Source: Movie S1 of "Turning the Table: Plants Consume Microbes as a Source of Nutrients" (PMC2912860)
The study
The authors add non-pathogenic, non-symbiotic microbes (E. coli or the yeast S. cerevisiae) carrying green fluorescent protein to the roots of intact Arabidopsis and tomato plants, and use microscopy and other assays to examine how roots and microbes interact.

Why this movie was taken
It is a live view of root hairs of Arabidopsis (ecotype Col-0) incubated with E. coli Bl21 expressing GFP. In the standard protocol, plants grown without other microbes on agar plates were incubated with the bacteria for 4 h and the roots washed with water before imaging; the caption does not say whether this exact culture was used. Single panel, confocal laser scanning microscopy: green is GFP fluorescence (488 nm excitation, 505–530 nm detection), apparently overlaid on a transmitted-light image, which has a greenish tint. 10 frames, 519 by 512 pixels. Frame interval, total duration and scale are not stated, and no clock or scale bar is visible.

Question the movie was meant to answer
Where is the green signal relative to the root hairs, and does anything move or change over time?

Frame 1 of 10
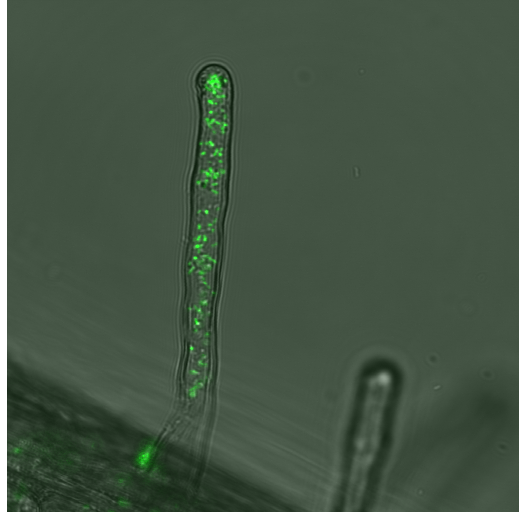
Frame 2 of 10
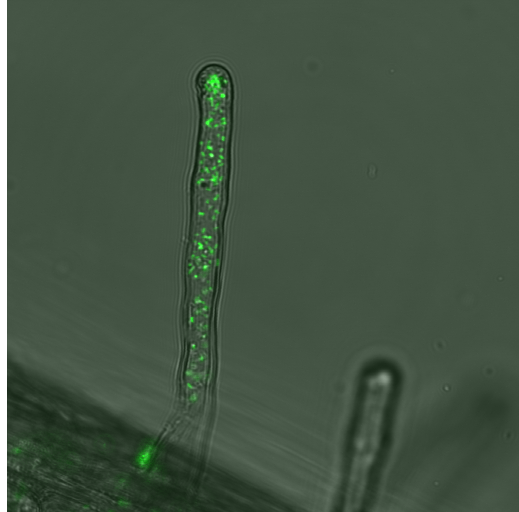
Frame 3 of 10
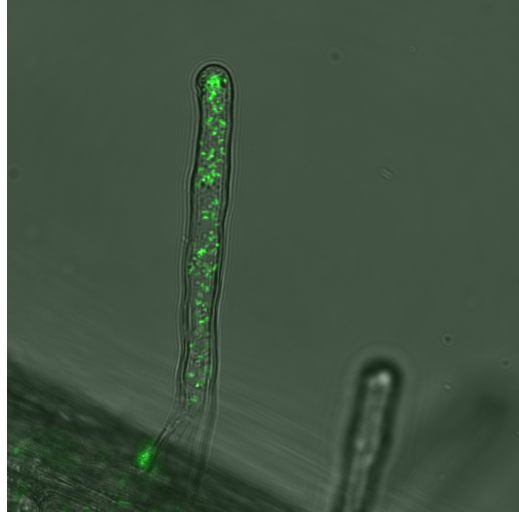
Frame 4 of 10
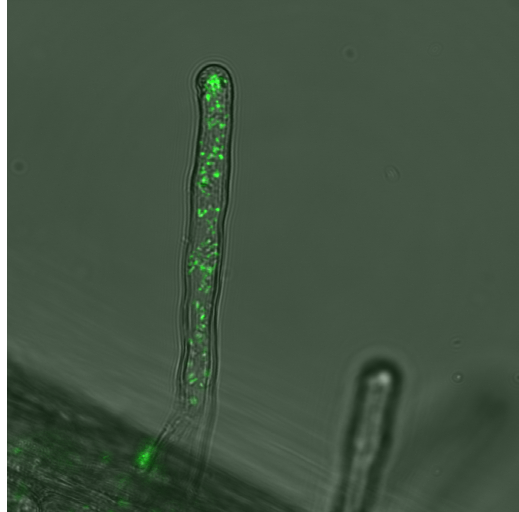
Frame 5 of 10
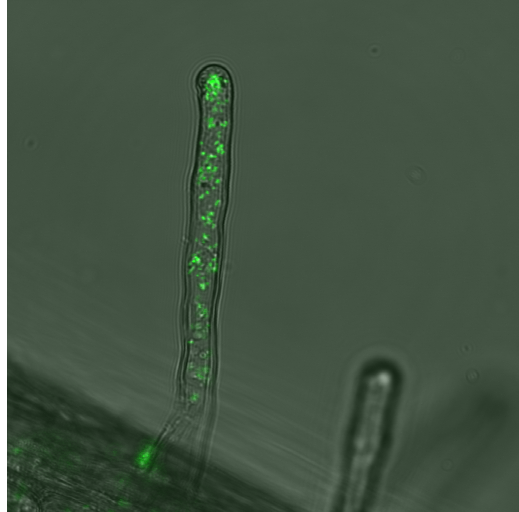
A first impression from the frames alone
A narrow stalk-like structure seems to link the filled hair's base to the brightest GFP patch on the root. The frames show the discrete GFP bodies ending near the hair base. From there a thin, paired outline runs obliquely to a fixed, elongated GFP patch at the root surface, while a second, blurred outline continues from the hair at another angle. The notes mention the patch but not this link. It could be a narrowed or collapsed hair base, a plug of bacteria or cytoplasm, a site of entry, or an overlying second structure. If continuous, the patch might mark the gateway or reservoir for the hair population. The continuity is my inference from one plane.

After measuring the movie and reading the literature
The "stalk" is probably the hair's flared foot
In the one bacteria-filled root hair filmed, the thin line running towards a bright green patch is best read as one edge of the hair's own widening foot; no green signal was seen in or moving along its clear upper part, but the film cannot show at what depth the patch lies.

The tests that would settle this, a z-stack through the base and bleaching or converting the patch, cannot be run on a single-plane movie. What follows concerns one hair.

The reader saw something real. In 10 of 10 frames a narrow band with paired outlines leaves the left side of the filled hair and runs obliquely to the brightest green patch on the root, while a blurred outline continues down on the right. Frames are registered to 0.05 px.

The other root-hair movie suggests what the band is. In Movie S2 both in-focus hairs widen into a foot, and the filled one narrows to a waist and then forks into two oblique limbs with paired dark lines that pass into the epidermal cell outline. The S1 band resembles the left limb (minima -5/0/+3 px, against -4/+2 px). I infer that stalk and right-hand outline are the two flanks of one foot, at about 70%. Three measurements weaken this: the stalk is about twice as sharp as the right outline, the other three S2 limbs match less closely, and the filled S2 hair's limbs show some green where the S1 stalk shows none. A folded foot or a crossing structure remains possible. Arabidopsis hairs start as a bulge of the cell wall, so a broad base is ordinary.

The gateway idea finds no support. GFP in the clear upper stalk is about 0.1 grey levels, against 6-18 in the hair just above. Its brightest pixel, 2.1, is no higher than in open medium, 3.0, while a hair body reaches 98. No body passes y 405. Patch glare hides the lower third. The patch keeps its position and shape (frame correlation 0.98, mid-hair 0.21). Patch and hair dim alike, to 0.72 and 0.71, as bleaching would give. The patch peaks to the outer side of the dark stripe, which favours a clump against the foot or in a neighbouring cell. Bacteria in the basal part of the hair cell remain a fair rival, since Fig 1B shows a filled hair beside a filled epidermal cell. Entry before filming is untested.

A comparable bright patch is absent at both S2 feet, so the pairing occurs once.

The paper cites Movie S1 only for streaming and does not mention stalk or patch. It does show surface clumps (Fig 1C) and clusters within wall-like outgrowths (Fig 4). Related papers discuss other routes.

Verdict: observation confirmed; probably ordinary anatomy beside a static clump. A plug at the waist is a weak lead.

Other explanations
1. Gateway or reservoir feeding the hair (about 5%). For: patch touches the lower flank. Against: 0 of 10 frames with GFP in the upper stalk; no body below y 405; patch and hair dim alike. Not testable: entry before filming, and the lower third of the stalk, masked by patch glare.
2. Bacteria in the basal part of the hair cell or inside a folded foot (about 25%; concerns the patch, compatible with the foot reading). For: Fig 1B shows a filled short hair beside a filled epidermal cell; patch partly overlaps the stalk outline. Against: it is offset to the outer side and does not spread.
3. Collapsed, folded or plugged base (about 15%, overlaps the main reading). For: pleat-like lines; bodies stop abruptly; slow transmitted-light drifts at four spots. Against: a focus change at a flaring foot looks the same.
4. Separate hair or fibre crossing the base (about 12%). For: stalk sharper than the right outline, one plane. Against: it joins the left wall and no crossing outline is seen above.
5. Drift or display artefact (under 2%): fixed in registered frames and visible in transmitted light.

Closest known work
PMC2912860 (source, opened): nearest. Same movie; same forked hair foot in Fig 1E/Movie S2; surface clusters by TEM. It does not describe the stalk or patch.
PMC2396171 (opened at passages): in Arabidopsis the first visible sign of a hair is a bulge of the epidermal cell wall. Same: developmental origin of a swollen base. Different: no bacteria.
PMC5647395 (opened at passages): endophyte in root hairs; summarises entry systemically or by micro-injuries on hairs. No basal patch or stalk in the passages read.
PMC6164190 (opened at passages): entry through root tip meristem cells, exit at hair tips. A different route.
PMC8150332 (search abstract only): bacteria inside root hair cells. PMC3115117 (follow-up by the source group): not available.
Left as new: only that one clump sits beside one hair foot, which is a detail and not a mechanism.

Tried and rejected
GFP in the upper stalk, with hair bodies as positive control: none in 10 of 10 frames. Patch losing signal while the hair gains: no, both lose about 28%. Patch movement: none. Drift: none. Matching bright patch in S2: smoothed maximum at the feet 22-26 (filled hair) and 2-3 (second hair), against 117 for yeasts there and 124 for the S1 patch. Literature: 6 searches, no hair-foot gateway found. Not resolvable: depth, interval, scale, GFP below the display black level, lower third of the stalk.

